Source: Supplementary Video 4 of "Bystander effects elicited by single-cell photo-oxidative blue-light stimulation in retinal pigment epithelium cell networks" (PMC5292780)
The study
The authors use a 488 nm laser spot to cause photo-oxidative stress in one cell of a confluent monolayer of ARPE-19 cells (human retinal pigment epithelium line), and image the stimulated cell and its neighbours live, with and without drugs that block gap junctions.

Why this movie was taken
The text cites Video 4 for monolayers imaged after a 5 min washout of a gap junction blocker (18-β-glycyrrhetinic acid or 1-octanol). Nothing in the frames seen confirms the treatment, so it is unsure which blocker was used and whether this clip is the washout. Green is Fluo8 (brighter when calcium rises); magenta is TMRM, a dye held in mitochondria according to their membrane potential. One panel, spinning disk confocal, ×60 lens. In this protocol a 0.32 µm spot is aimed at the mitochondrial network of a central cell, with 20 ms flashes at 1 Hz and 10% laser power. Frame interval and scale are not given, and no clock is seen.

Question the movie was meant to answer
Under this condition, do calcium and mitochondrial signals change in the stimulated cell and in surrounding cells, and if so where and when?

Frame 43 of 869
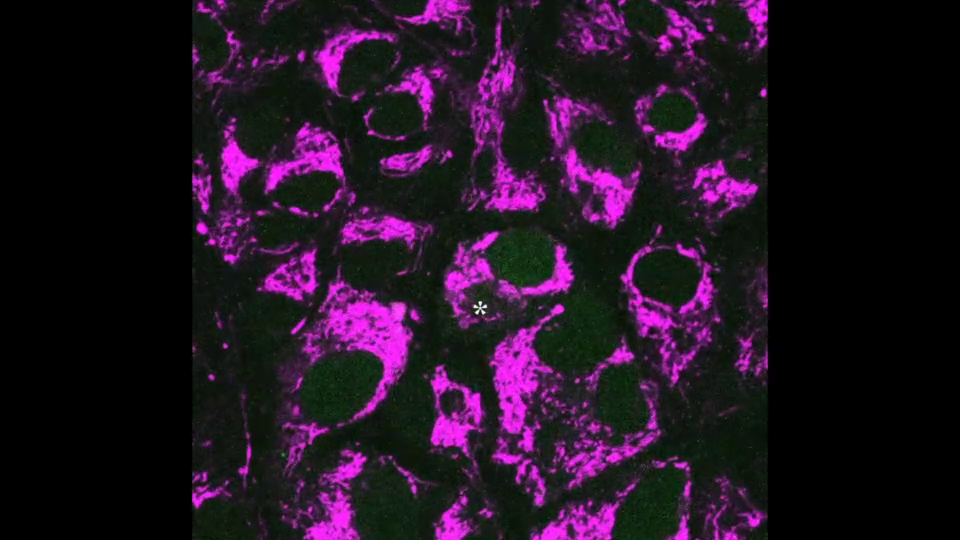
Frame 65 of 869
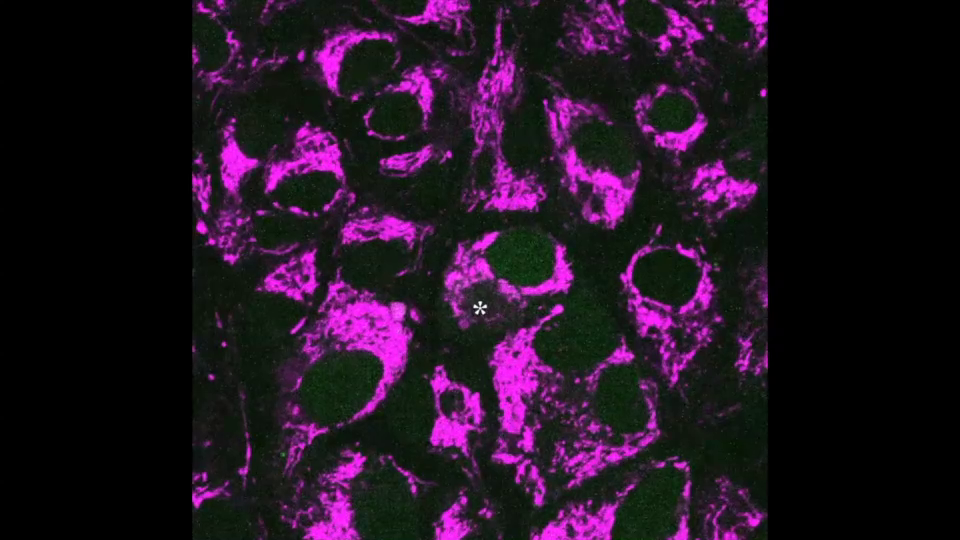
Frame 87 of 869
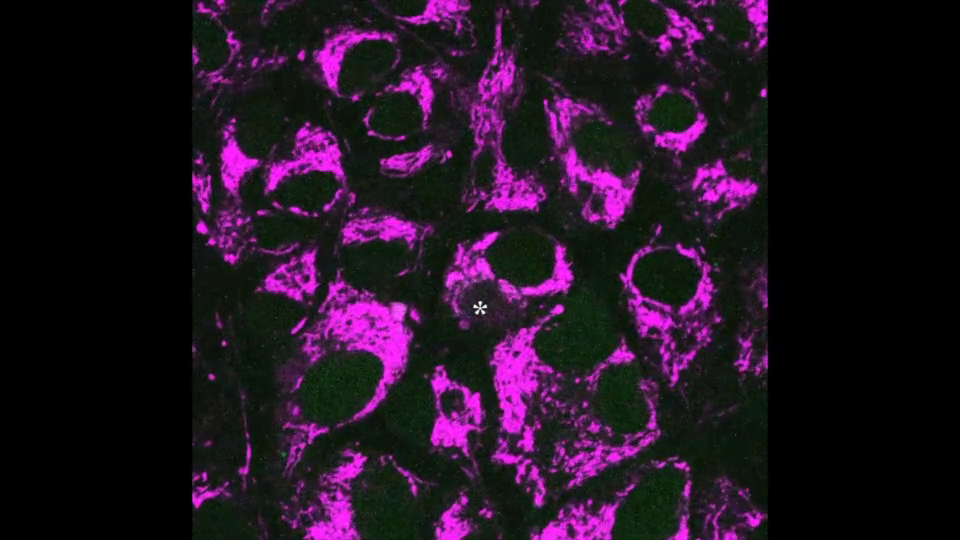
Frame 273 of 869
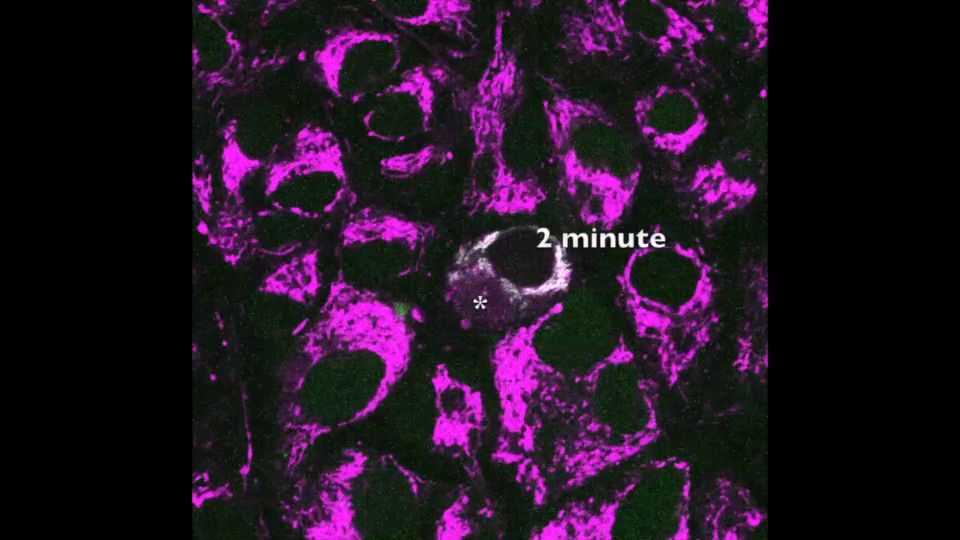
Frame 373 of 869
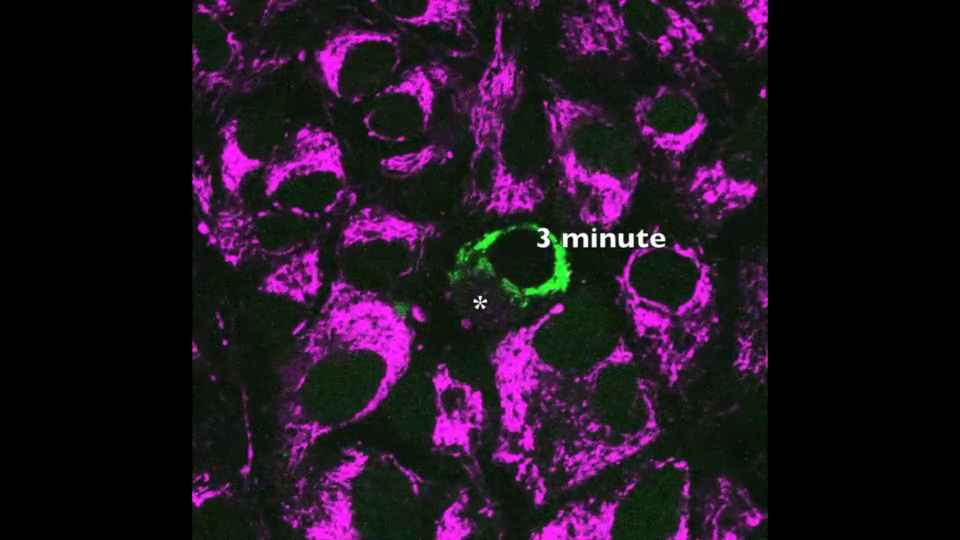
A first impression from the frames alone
Fluo8-channel signal sweeps through mitochondria before visible TMRM loss, then strengthens as they depolarise. Frames: organelles bordering the mark gain Fluo8-channel signal while still rich in TMRM. The gain reaches the far side of the nucleus by about frames 199-249, TMRM drains over 273-373, and the Fluo8-channel signal is at its strongest around 373-447. Knowledge: calcium entry through the uniporter needs membrane potential, so the early gain could be uptake, but continued brightening after depolarisation is not expected from it. Inference: there may be two phases, first calcium loading or flavin oxidation, then relief of Fluo8 from absorption or energy transfer by TMRM. The TMRM display is saturated, so partial TMRM loss could be hidden, and the summary's dismissal of unquenching is weaker than it sounds.

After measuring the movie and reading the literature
Mitochondria light up green before losing voltage dye
In one light-struck cell a calcium-dye signal spreads through the mitochondria away from the struck point, mostly before they lose their voltage dye; a second cell shows a similar overall order, but not the same spread, and the cause was not tested.

The cause could not be tested: no clip lacks Fluo8 or is stated to lack TMRM, and none images blocked mitochondrial calcium uptake. Two checks also went against my first reading. In the vehicle movie, TMRM first dips below 90% of its start before green onset in 32 of 55 patches, against 9 of 42 here. And the outward spread of green onset does not repeat there.

What is seen is still real. After a blue spot strikes this cell, green flashes in nucleus and cytosol, then appears in mitochondria, starting near the spot (about frame 115) and reaching the far rim about frame 218 (rho 0.82, one cell). Green onset precedes the last 90% TMRM frame in 38 of 42 patches and the first fall below 90% in 33 of 42. Green peaks after TMRM half-loss in 34 of 42. TMRM shows up in the nucleus from about frame 177, so at the far rim green onset coincides with dye redistribution.

The two-phase interpretation is partly supported. Early gain on charged mitochondria fits calcium uptake, and most gain precedes most TMRM loss in both two-colour cells. A later optical relief is possible: 33 of 44 patches here brighten at least 1.1-fold as TMRM drains. But green falls to a median 0.87 over the same TMRM loss in the vehicle cell, with 57 of 60 patches flat or falling, and this cell's middle region stays flat near 57. Continued uptake also explains brightening during early TMRM loss, since half-loss is only about 18 mV (established knowledge). I put calcium loading at 65% and material TMRM relief at 15%. Flavin and photochemical brightening stay open.

Nuclear green falls near background before far mitochondria brighten. Bleaching or leak of free dye is a possible reason, untested.

The source paper already states the order, and Fig 4e gives its latencies. Fig 4a shows this very field as 100 uM bGA, so the clip is not the washout. Fig 4a also puts the vehicle stimulation mark elsewhere than the movie does; from that approximate site, green onset is unordered (rho -0.04), later green rise is ordered (0.73 at 75%), and TMRM half-loss is ordered too (0.77), unlike here. The nearest outside paper opened, on endothelial cells, has the same order without a within-cell wave in the passages read. What is left as new is the outward green onset in one cell: an ordinary finding of modest interest.

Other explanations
1. Calcium first, then partial relief of Fluo8 from TMRM (the reader's two phases), as a material part of the late gain: about 15%. For: 33/44 patches here brighten as TMRM drains (median 1.35x). Against: vehicle median 0.87x, 57/60 flat or falling; 11/44 here flat or falling. Falling calcium or bleaching could mask relief in those places, so it is not excluded.
2. Photochemical or ROS brightening of dye: about 9%. For: distance order in one cell. Not separable here.
3. Flavin oxidation: about 7%. For: no dye-free control. Against: green returns near baseline while TMRM stays lost; mitochondria nearest the spot gain none; unflashed neighbours in vehicle rise 43 to 74, though cytosolic green contributes.
4. Early partial depolarisation precedes and starts the green gain: not excluded on the lower-right side of the vehicle cell (TMRM 0.81-0.92 of start at green onset in patches over 90 px from the movie mark). Here T/T0 is below 0.9 at onset in only 4/42.
5. Display, bleed or focus artefact: about 3%. Neighbour mitochondria in frame stay at G 35-40 while T falls 157 to 87.
6. Saturation hiding earlier TMRM loss: unlikely at 30-60 px (unsaturated pixels, TMRM mostly at or above start, nuclear TMRM flat at first); open at the far rim.

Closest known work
Nearest: PMC5292780 (opened, source): this field and this order. Left as new: only the outward green onset within one cell.
Nearest outside: PMC3473031 (opened): endothelial cells, Fluo-4 with X-Rhod-1 or TMRM; mitochondrial calcium rises, TMRM loss begins 1-2 min later and dye appears in the cell body. Same order and release. Differs: air-bubble stimulus, calcium and TMRM in separate cells, no within-cell wave reported in the passages read, and depolarisation persisted when ruthenium red blocked the calcium transient.
PMC6009383 (opened, abstract only): laser photosensitisation of some mitochondria makes non-irradiated ones lose potential; no calcium in the abstract.
PMC3150422 (opened) and PMC2813265 (title/opening only): models of ROS-driven spread.
PMC6394642, PMC9313431 (openings only): calcium overload and depolarisation in neurons.
PMC10627182 (opened): no match for quenching terms.

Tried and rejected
1. A two-step green rise was my own artefact: the text mask removed near-white mitochondria. Unmasked, it is continuous.
2. My first vehicle order test used a TMRM peak after an early fall as reference, which flattered the order; the stricter test gives 32/55 against.
3. The vehicle distance test from the movie's mark (rho -0.75 for TMRM half-loss) used a misplaced origin; redone from an approximate figure site.
4. TMRM at saturated pixels was replaced by initially unsaturated pixels.
5. Speed not given: frame interval, scale and labels are unreliable.

